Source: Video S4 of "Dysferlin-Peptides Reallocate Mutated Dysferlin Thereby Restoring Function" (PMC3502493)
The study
Dysferlin is involved in calcium-dependent repair of the muscle cell membrane, and mutations in its gene cause a limb girdle muscular dystrophy (LGMD2B). The authors add short dysferlin-derived peptides, coupled to the cell-penetrating peptide TAT, to cultured patient myotubes carrying dysferlin missense mutations, and test dysferlin location and membrane repair.

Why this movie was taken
It is the normal control in the laser wounding series: a primary human myotube from a person without the disease, no peptide added. The others show DYSF p.G299R patient myotubes with no peptide, nonsense peptide or matching peptide. The green signal is FM1-43, a dye in the medium (2.5 µM, with 2.5 mM calcium) used to follow dye entry after wounding. A 2.5 × 2.5 µm area at the cell boundary was irradiated with an argon laser for 37 s. Single panel, confocal, 63× oil lens. The methods give 24 images after injury, every 20 s; the file has 25 frames, the first probably before injury (not stated). No clock or scale bar is visible in the frames supplied.

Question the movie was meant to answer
After a laser wound to a normal myotube, does FM1-43 fluorescence change, where, and over what time?

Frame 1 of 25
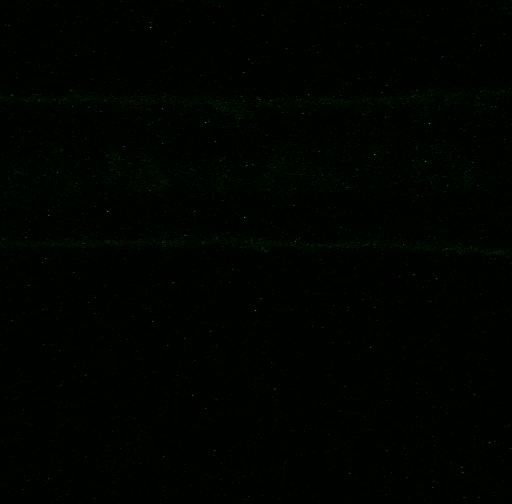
The myotube, a long multinucleate cell made by fusion of myoblasts, is holding FM1-43 at its surface, as expected while its plasma membrane is a closed barrier. FM1-43 is amphipathic and cannot readily cross a bilayer; it is nearly dark in water and fluoresces once inserted in lipid. Here it faintly traces the two long edges of one myotube, where the sarcolemma is seen side-on, while the medium stays dark. The weak, patchy interior haze could be endocytosed dye, out-of-focus surface membrane or autofluorescence. A slightly broader patch just inside one edge may be a membrane fold or dye already taken up.

The laser will breach a small area of this boundary. Dye can then reach the abundant internal membranes and light up, so fluorescence accumulating at the wound reports entry, until resealing stops the supply. In other work, calcium flowing through such a wound triggers vesicle recruitment and fusion and patch formation, with dysferlin, a C2-domain protein of the sarcolemma and vesicles, taking part. This normal cell should have working dysferlin, and the medium supplies calcium.

No concentrated dye focus marks either edge, so the cell shows no sign of a breach, consistent with a pre-injury image, though one frame cannot prove that.

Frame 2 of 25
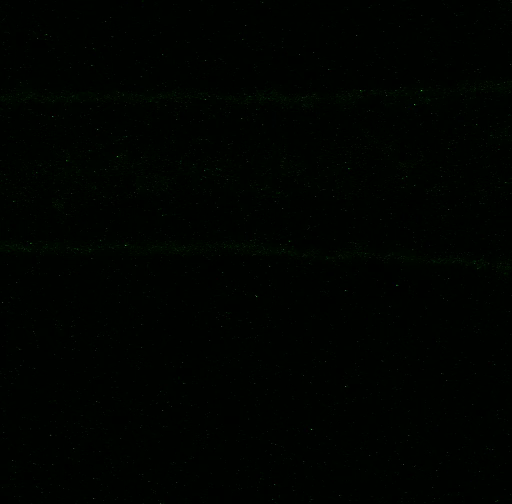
The myotube still keeps FM1-43 out of its interior, but the laser has probably just struck. Patient myotubes of the same series already show a dye focus in their second image. In them, as here, the sarcolemma and interior haze are dimmer than in frame 1 (the far edge by about a fifth here), as expected if the irradiation bleached bound dye. In this cell one short stretch of one edge is slightly thicker than the rest, only just above the noise, so little dye can have reached internal membranes. A small breach, a quickly closing one or a weak hit would all look like this, and a dark interior cannot separate them.

The two edges also lie further apart, so the cell looks about 5 to 10% wider. Swelling from ions and water entering, or relaxation, could do this, but a focus shift across a rounded cell would look the same. The broader patch inside one edge is no longer distinct, which fits bleaching, a fold or a change of focal plane better than a stable dye-filled compartment.

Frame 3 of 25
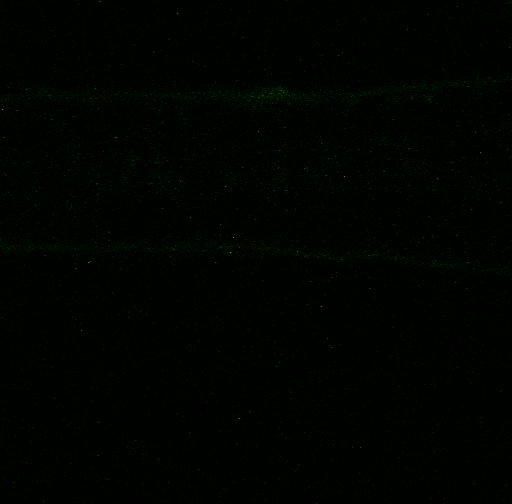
The myotube now gathers FM1-43 at one short stretch of its sarcolemma, the first distinct sign of a local wound. The focus sits on one edge, where a slight thickening was already visible in frame 2, bulges slightly outward and fades into a dimmer haze just beneath the membrane. The opposite edge and the deeper cytoplasm are no brighter than in frame 1.

The likely cause is dye passing through a small breach and binding the first membranes it meets, which would keep the signal local. Vesicles and sarcolemma collecting or folding at the wound would also add stained lipid, and the outward bulge could be such membrane or a small bleb. Brightness alone cannot separate entry from membrane build-up. A focus change is less likely, because the neighbouring membrane brightened far less. Whether the signal keeps growing or levels off will suggest how soon the supply of dye is cut off.

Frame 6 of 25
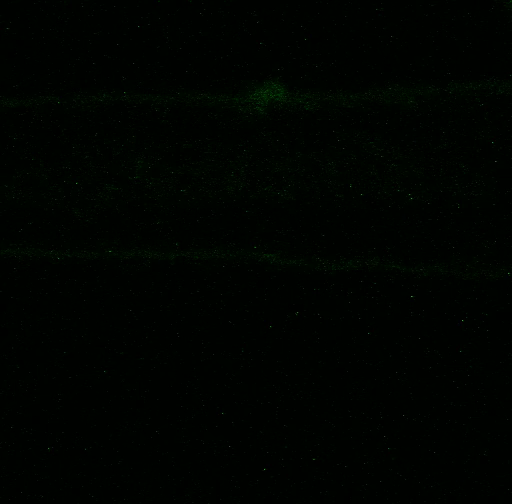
The wounded stretch of sarcolemma keeps gaining FM1-43-stained membrane, so the response has not levelled off. Over about a minute, if images are 20 s apart, the local signal more than doubles and the focus becomes a small dome outside the edge, about twice as tall as in frame 3, with a shorter extension into the cytoplasm beneath. The stain beneath the edge rises only until about frame 4 and then holds, so most of the later gain lies at or outside the sarcolemma. The interior haze returns to about its frame 1 level, evenly along the cell rather than from the wound, so no front of dye is spreading inward.

Continued growth therefore does not prove that the hole is still open. Vesicles fusing at the site would expose new lipid to dye in the medium, and dye may still be equilibrating with membrane already there. The persistent dome makes a real protrusion, a bleb or a mound of repair membrane, more likely than a passing fold. The cell also keeps widening, to about 15% above frame 1 at the wound, which could be swelling or a focus change.

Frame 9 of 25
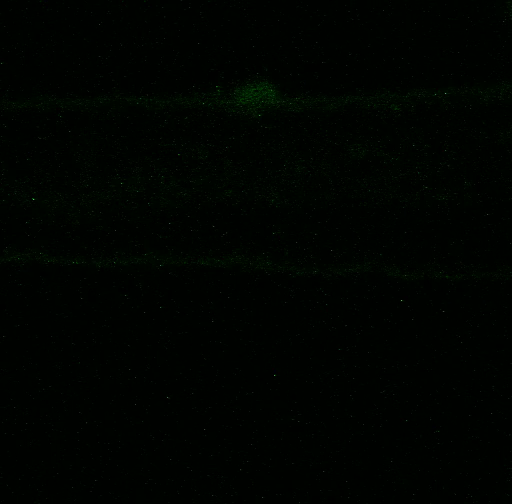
The wounded sarcolemma is still adding stained membrane, mainly by enlarging the mound rather than making it brighter. Over roughly another minute at 20 s per image, the signal changes little until frame 8 and then steps up, ending about a third higher, while the stain outside the cell edge doubles. The lopsided dome rounds out into a broader, slightly taller cap that sits mostly outside the edge, with only a small, dim foot in the cytoplasm beneath. Part of its shift along the cell is probably drift.

FM1-43 fills the cap fairly evenly instead of outlining a dark centre. A simple fluid-filled bleb should show a stained rim, so this favours a mound packed with vesicles or folded membrane, although an optical section grazing a bleb's surface could look the same.

The foot does not grow and the deeper cytoplasm stays faint, so dye is not visibly spreading along the myotube. That fits a small or closed breach, but binding to local membrane could also hold dye here, and the wound site has not reached a plateau.

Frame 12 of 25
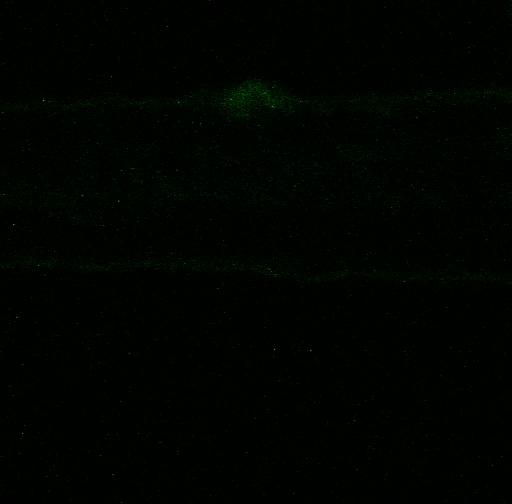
The wounded site is now spreading its stained membrane sideways along the sarcolemma more than building it outward. Over about another minute, the compact cap broadens by about a third into a lower-shouldered mound, while its height barely changes. Total FM1-43 signal again rises by about a third, at least as fast as in the minute before, so the site is truly gaining stained membrane and not just flattening what it had. Newly recruited vesicles fusing at the margins, or dye reaching more of the gathered membrane, could supply it.

The stain also becomes uneven: one side keeps a foot in the cytoplasm, while beside it the mound arches over a darker notch. That tempers my last note's case for a solid mound, because a shell of membrane over unstained cytoplasm, as in a broad bleb, would also look like this.

The deep cytoplasm and opposite sarcolemma remain faint and the foot grows little, so the gain is still confined to the wound. The cell is now about a fifth wider here than in frame 1, through swelling, relaxation or a focus change.

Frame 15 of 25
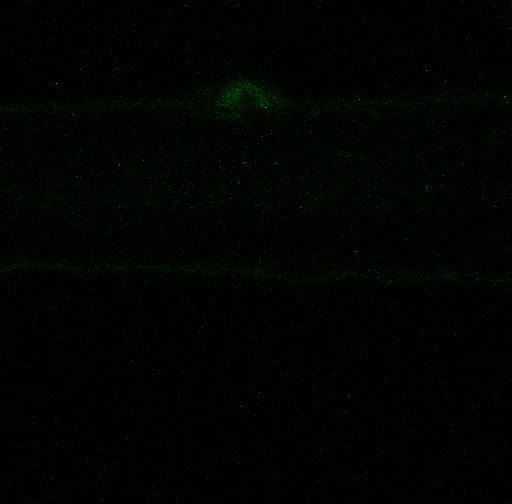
The wound site pauses in its gain of FM1-43 and mainly reorganises the stained membrane it already has. Over about another minute, the signal steps up by about a tenth at frame 13 and then holds level, while the mound stops widening, draws in slightly and rises by about a quarter. The dark notch beneath it opens into a clearer hollow. Stain now forms a thick arch over this core, with a dim skirt around it and a weaker foot in the cytoplasm on one side.

The arch weakens my frame 9 case for an evenly packed mound. It probably reflects a bleb-like protrusion whose membrane, perhaps with attached vesicles, surrounds material poor in stained membrane, such as cytosol or actin. The band looks too thick and diffuse for one crisp sarcolemmal line, although tilt or a small focus change could contribute.

The core and deep cytoplasm stay dark, so dye is not visibly flooding inward. A resealed breach could pause like this, but so could saturation of accessible local membrane, and three level images are too few to call a plateau.

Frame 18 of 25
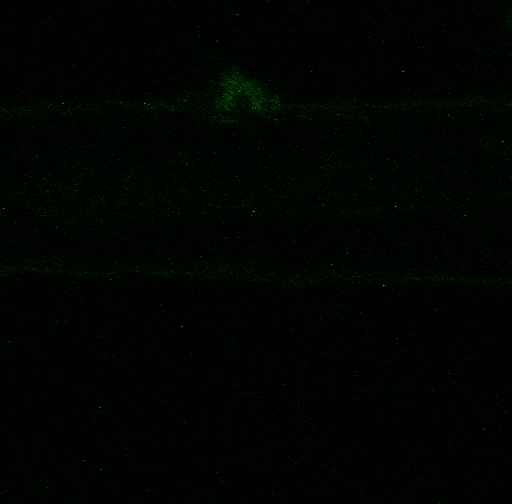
The wound site starts pushing stained membrane outward again after its pause. Over about another minute at 20 s per image, the arch changes little until frame 16. Its crown then rises into a lopsided, diffuse peak, so the protrusion stands about 40% taller, while the flanks stay anchored at the sarcolemma. Total FM1-43 signal rises by nearly a fifth, all of it outside the cell edge, so this is new stained membrane as well as a change of shape.

The dark hollow does not enlarge as the crown thickens. A simple bleb inflating with cytosol should widen its core and stretch its wall, so this growth more likely reflects membrane piling up on the outer side, perhaps fused vesicles, folds or small buds being extruded. Laser-wounded human myotubes in other work build an external cap of tangled membrane (PMC7409186). No piece has detached here, and a tilting protrusion could look similar.

The weak cytoplasmic foot persists as a thin band, and the deep cytoplasm remains faint. Continued gain outside the cell therefore need not mean that dye is still entering through an open breach.

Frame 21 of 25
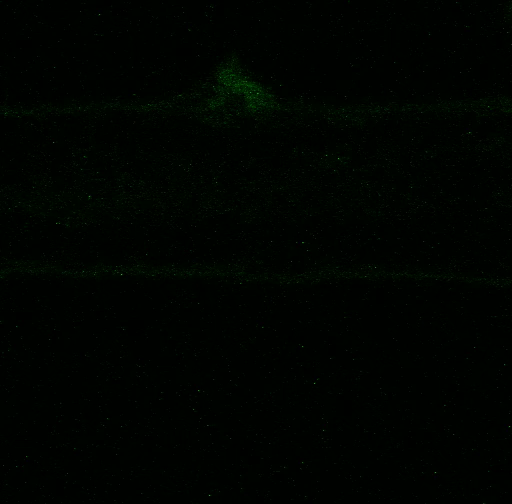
The wound site keeps pushing membrane outward, but now by redistributing what it has more than by adding to it. Over about another minute, the peak rises step by step, by about a third, while the flank beneath it thins and dims. The remaining stain forms a slanted band from the crown down to the opposite flank, and the overall signal rises only about 5%. My frame 18 idea of membrane piling up therefore needs tempering: much of the rise probably comes from material moving or tilting within the protrusion, though one flank leaving the focal plane could look similar.

The tip fades gradually without a sharp rim, as expected for loose folds or small vesicles rather than a smooth, inflating bleb. It remains attached, so shedding is still only a possibility.

The cytoplasmic foot becomes more diffuse and loses almost half its stain, and the deep cytoplasm stays faint. About six minutes after the focus appeared, dye is still not visibly spreading inward, which fits a sealed or well-plugged breach without proving closure.

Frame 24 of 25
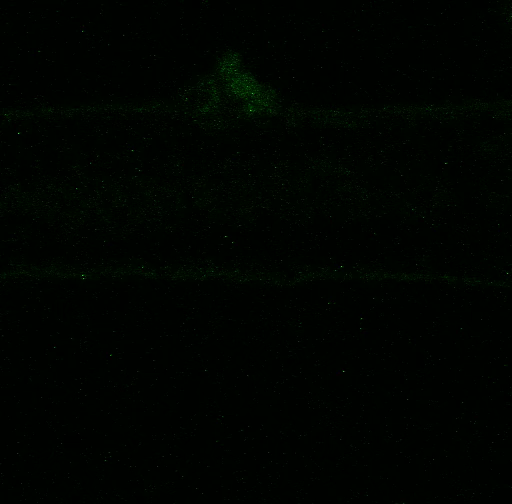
The wound site is rearranging its protrusion and again gains some FM1-43, by roughly 10 to 20% over about another minute. The tip moves only a little further out but fills in from a faint point to a blunt crown, where most of the gain lies, while the main band becomes broader and more diffuse. The weaker flank thins and pulls apart from the crown, so the dark hollow now extends up between them. Membrane folds or vesicles added to and shifting within the protrusion probably explain this, though a tilting, partly out-of-focus shell could look similar. A dim lobe beside the weak flank could be another small protrusion, but it is near the noise.

The loss of a continuous arch argues further against one smooth, inflating bleb, and the crown remains attached. About seven minutes after the focus appeared the deep cytoplasm is still faint, and the stain beneath the edge stays low, so the new signal is outside the cell. That fits a breach closed or plugged early without proving it.

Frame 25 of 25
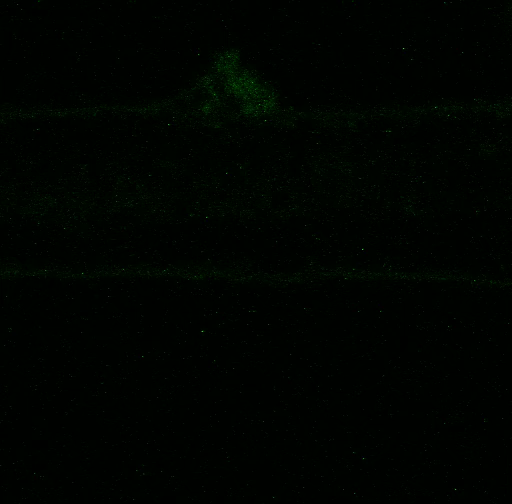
The wound site changes little over this last interval, about 20 s, and shows no clear gain in FM1-43. The crown becomes slightly blunter, and the dark cleft still separates it from the weaker flank. A faint line of sarcolemma now seems to slope up to that flank, so the dim lobe I noted in frame 24 is more likely the lifted shoulder of the protrusion than a separate one, though the signal is near the noise.

Across the movie, this normal myotube gained dye at one short stretch of sarcolemma, about sevenfold since frame 3 and increasingly outside the cell edge. The interior haze ended only about a third above frame 1, with no spread from the wound, and the opposite edge hardly changed. Resealing or plugging that limits entry, with stained repair membrane pushed outward, probably explains this. A very small wound, or dye trapped by local membrane, could look similar. The untreated patient myotube of this series instead fills with stain within about 20 s of its focus appearing, but that is one cell against one, and dysferlin itself is not visible here.

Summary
An intact sarcolemma keeps FM1-43, which fluoresces in lipid, out of the myotube. A breach should let dye reach internal membranes until the hole is resealed or plugged. In other work, calcium entry drives this repair through vesicle fusion and patching, with dysferlin taking part. Here both sarcolemmal edges begin faintly stained (frame 1). By frame 2 both are dimmer, as in the patient movies, so the laser probably struck in between; a slight local thickening appears there and a clear focus by frame 3. At 20 s per image, it grows into a dome after about 1 min (frame 6) and a broad mound after about 3 min (frame 12). Its signal pauses near 4 min (frames 13 to 16), then stained membrane pushes further outward as a peak by about 6 min (frame 21). After about 7 min (frames 24 to 25) it is a blunt crown beside a dark cleft, with a further modest gain in stain. Stain beneath the edge stops rising within about 1 min and later falls, and the deep cytoplasm stays faint. The myotube probably limited entry early and extruded or rearranged membrane at the wound, but closure itself is not visible.

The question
Yes, FM1-43 fluorescence changes, but strongly only at one short stretch of sarcolemma. It begins by frames 2 to 3, more than doubles by frame 6, reaches about four times the frame 3 level by frame 12, pauses at frames 13 to 16 and ends about sevenfold higher. The share outside the cell edge grows from almost none to over four fifths. The interior haze ends about a third above frame 1, evenly along the cell, and the opposite edge changes by only about 5%. In the untreated patient myotube (Video S1), haze near the wound rises more than tenfold by frame 3. This normal cell shows no such spread. In other work, normal human myotubes resealed a small laser wound within about 80 s by FM1-43 (PMC7409186), and wild-type myotubes showed no dye influx over 280 s (PMC3274833). The movie answers where clearly and when partly, because the irradiation is not marked. It does not prove resealing: a small wound or locally bound dye could look similar, and there is one cell per condition.

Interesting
First, the wound builds an outward protrusion with a dark core that later opens into a cleft (frames 12 to 25), and it gains stain while the stain beneath the edge fades. Extruded repair membrane fits best: wounded human myotubes carry an external cap of tangled membrane in electron micrographs (PMC7409186). The untreated patient cell instead shows round, sharp-rimmed blebs. I am confident of the protrusion, less so of its nature. Z-stacks with membrane and actin markers, then electron microscopy, would test this.

Second, the myotube widens from frame 2 on. By frame 12 it is about a fifth wider beside the wound and about an eighth wider farther away; one end then narrows again. Water entry with ions, or relaxation, could do this; a focus change could mimic it. My confidence is moderate that the outline widens and low on the cause. Volume imaging with a cytosolic dye, beside unwounded and osmotically adjusted controls, would separate these.

Third, the diffuse patch in frame 1 lies just inside the edge that later responds, beside rather than under the first focus, and is gone in frame 2. It could be a pre-existing fold or endosomes that supply repair membrane, or chance. My confidence is low. Longer pre-injury recordings, and wounds placed beside or away from such patches, would test it.

